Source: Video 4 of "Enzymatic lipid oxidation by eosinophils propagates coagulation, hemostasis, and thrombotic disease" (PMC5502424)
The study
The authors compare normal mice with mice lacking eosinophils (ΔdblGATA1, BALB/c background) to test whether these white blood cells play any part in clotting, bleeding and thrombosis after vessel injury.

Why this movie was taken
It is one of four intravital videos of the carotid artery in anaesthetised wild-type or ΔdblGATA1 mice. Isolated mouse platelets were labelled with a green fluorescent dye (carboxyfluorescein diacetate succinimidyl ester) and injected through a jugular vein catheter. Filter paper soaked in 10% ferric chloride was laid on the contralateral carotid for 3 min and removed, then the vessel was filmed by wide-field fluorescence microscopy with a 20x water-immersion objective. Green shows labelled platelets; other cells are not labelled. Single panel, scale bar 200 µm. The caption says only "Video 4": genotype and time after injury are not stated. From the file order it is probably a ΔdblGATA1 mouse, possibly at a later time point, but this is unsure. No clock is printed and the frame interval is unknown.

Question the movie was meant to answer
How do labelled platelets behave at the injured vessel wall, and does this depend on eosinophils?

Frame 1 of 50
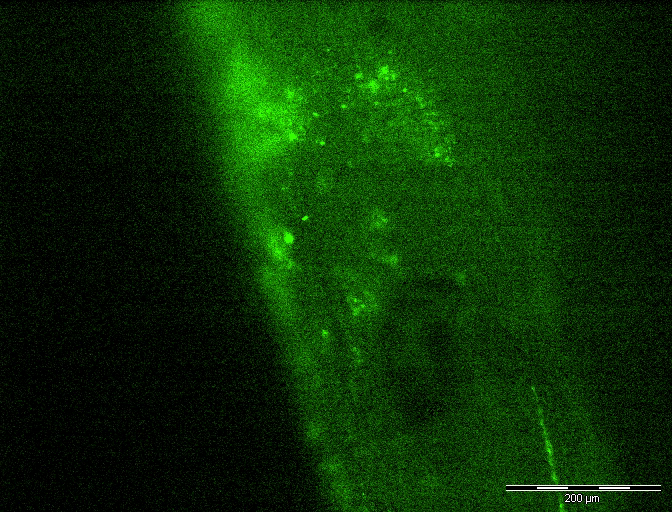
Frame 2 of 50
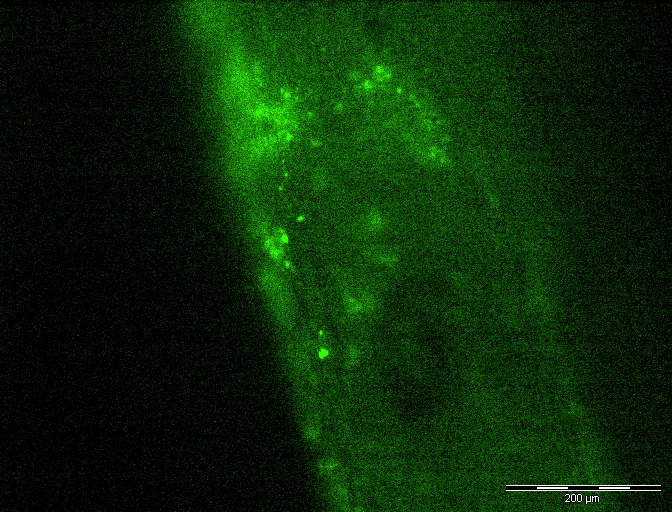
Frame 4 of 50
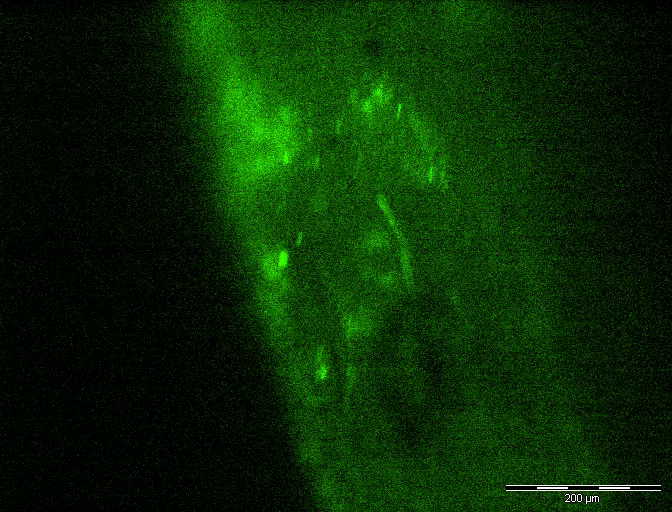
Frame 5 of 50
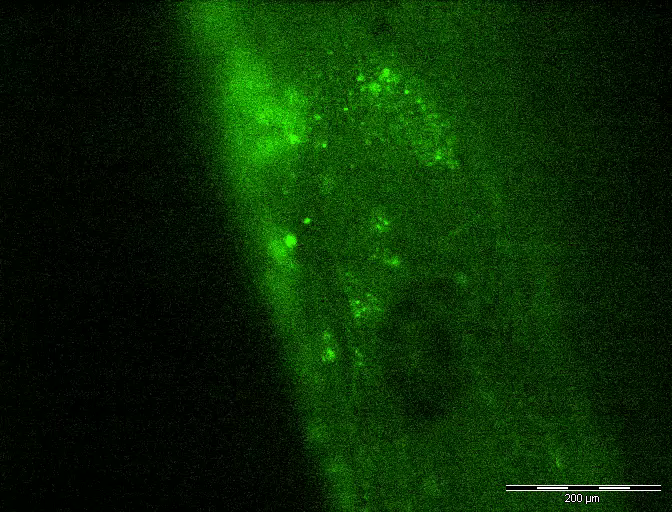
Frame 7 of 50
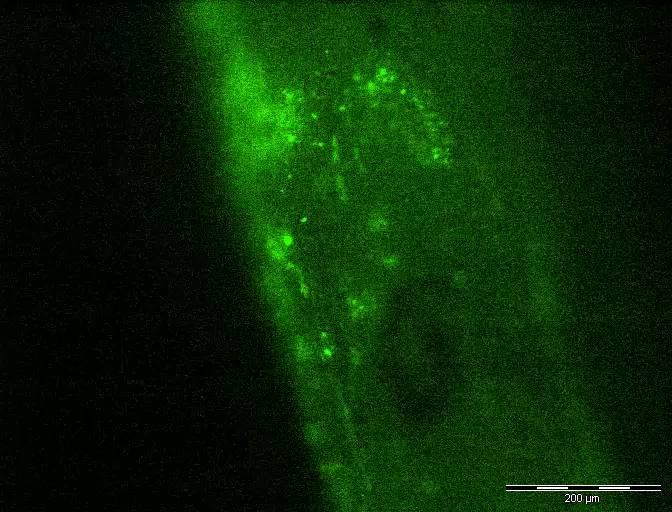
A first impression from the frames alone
The injured wall follows two separate rhythms: a lengthwise shift and an independent change in depth. Seen in frames: the deposits shift along the vessel about every 5-6 frames (near frames 3-4, 8-9, 14-15, 20-21, 26, 31-32, 37, 42-43, 48-49; kymograph). A second cycle of about 3.6 frames changes which deposits are sharp. The wall cluster and small specks are sharpest, with the arc soft, near frames 2-3, 6, 9-10, 13, 16-17, 20, 24, 27, 31, 35, 38, 43, 46-47 and 50; the arc sharpens between these. The cycles are not locked: the wall is displaced with a sharp arc at frames 15, 26 and 37, but with a soft arc at 9, 20, 31 and 43. This refines the notes, which tied focus to the same movement. Inference: breathing could drive the lengthwise shift and an undersampled heartbeat the depth change. The plain ratio of about 1.5 is low for heart to breathing in a mouse, but the first alias of the faster cycle gives about 4, which is plausible. If so, the wall still pulses, and the movie carries its own clock.

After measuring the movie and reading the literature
Breathing and pulse probably both move the artery
In this film the injured artery moves to two separate beats, probably a large lengthwise tug from each breath and a smaller pulse-driven change in focus and sideways position, but the film cannot show which organ drives which beat, nor whether the second beat is an undersampled heartbeat.

The film shows the carotid of an eosinophil-deficient mouse 30 min after ferric chloride, with a dissolving thrombus. The first reader saw the wall obey two rhythms. The pixels agree; the cause remains inferred.

What is seen. In 9 of 9 cycles the field jerks 25-38 pixels along the vessel and relaxes, every 5.6 frames. Separately, every 3.65 frames, focus passes between the arc and the wall cluster, in antiphase, so the focal plane moves rather than the image smearing. Of the 18 frames listed as cluster-sharp, 17 are; all 7 named combinations of displacement and arc sharpness are right. The obvious trap is that a sharp jerk has harmonics, and the fourth folds to 0.287-0.288 per frame; the measured 0.270-0.276 excludes it over the whole film, although the first half alone, at 0.283, would not. One correction: the second rhythm also moves the wall sideways, and the first also affects arc focus, so they differ in timing, not cleanly in direction.

Repeats. Video 3, the same genotype at 5 min, has the pair at 0.152 and 0.260, again clear of harmonics. The two wild-type films show one clear rhythm each. Two films against two cannot support a genotype claim; mounting is as likely.

What is not shown. Nothing recorded heart or chest. Two tests that could have tied the second rhythm to the pulse came out empty: 20 platelet streaks do not lengthen with its phase (p=0.83, good power only for large swings), and vessel width stays below its chance threshold, by a measure too insensitive to count against it. Only the left edge moves with it. Breathing plus pulse remains the best account, at about 80%.

The inference of an undersampled heartbeat rests on a normal mouse heart rate. These mice received medetomidine, midazolam and fentanyl, which slowed C57BL/6N mice to 248 beats per minute (PMC10063441). A plain pulse at that rate implies about 15 frames per second and 162 breaths per minute; an aliased one, 5.7 frames and 61 breaths. Neither is excluded. The stated 10 frames per second is a playback rate, and no acquisition rate was found. The film is not yet a clock.

The paper plots occlusion times, not wall motion. Heart and breathing motion in exposed carotids is a known nuisance, handled by gating. The practical lesson is modest: compare sharpness of deposits only at matched phases. A real observation with, most likely, an ordinary explanation.

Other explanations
(a) One rhythm and its folded harmonic: rejected in both two-rhythm movies (Video 4: 0.287-0.288 vs CI 0.270-0.276; Video 3: 0.238 vs 0.258-0.262). Against rejection: Video 4's first half alone fits 0.283. About 2%.
(b) Motion blur alone sets sharpness: rejected as main cause by the antiphase of arc and cluster; blur does add on fast limbs. About 2%.
(c) Operator focusing, stage or lamp cycling: 13 evenly spaced minima, sideways motion, recurrence in Video 3; not independently excluded. About 5%.
(d) Second rhythm is another body movement or vasomotion, or the roles of breathing and pulse are otherwise wrong: regularity argues against, but the null streak and width tests leave it open. About 11%.
(e) Within breathing plus pulse, the heartbeat is aliased (first reader's version): open, about 45%.
(f) In Videos 1-2 the single rhythm may be breathing or pulse; undecided.

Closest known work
NEAREST, opened: PMC7187339, review of motion artefacts in small-animal intravital microscopy; states that exposed carotid arteries needed fast gated acquisition and describes heartbeat- and breathing-triggered and retrospective gating. Same cause of motion. Left as new: only the two frequencies measured in this dataset.
Opened: PMC3543396, removes frames spoiled by heart and breathing motion. PMC10063441, 248 bpm in mice under the same three drugs, no imaging. PMC12746205, related anaesthetic in mice including BALB/c; passages read gave no breathing rate.
Not opened, titles and abstract openings only: PMC6037484, PMC4428079, correction of or gating for physiological motion.

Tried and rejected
First registration hit its 35 px limit at five frames (9, 15, 26, 37, 43); redone at ±60 px. First streak detector counted scale-bar and edge residue and used phase-matched references, so its results, including a 0.40 phase clustering, were discarded; the cleaner detector found no phase dependence of length or count. Vessel width: null, and too insensitive to matter. Folded waveforms as a test of aliasing: indecisive; three-harmonic fits for dx and cluster wiggle and should not be read for direction. Blur length as an exposure clock: cannot fix the frame interval. Second rhythm in Videos 1-2: none convincing; a 0.25 secondary peak in Video 2 relative motion lies where a sidelobe of its 0.222 peak is expected and did not persist.

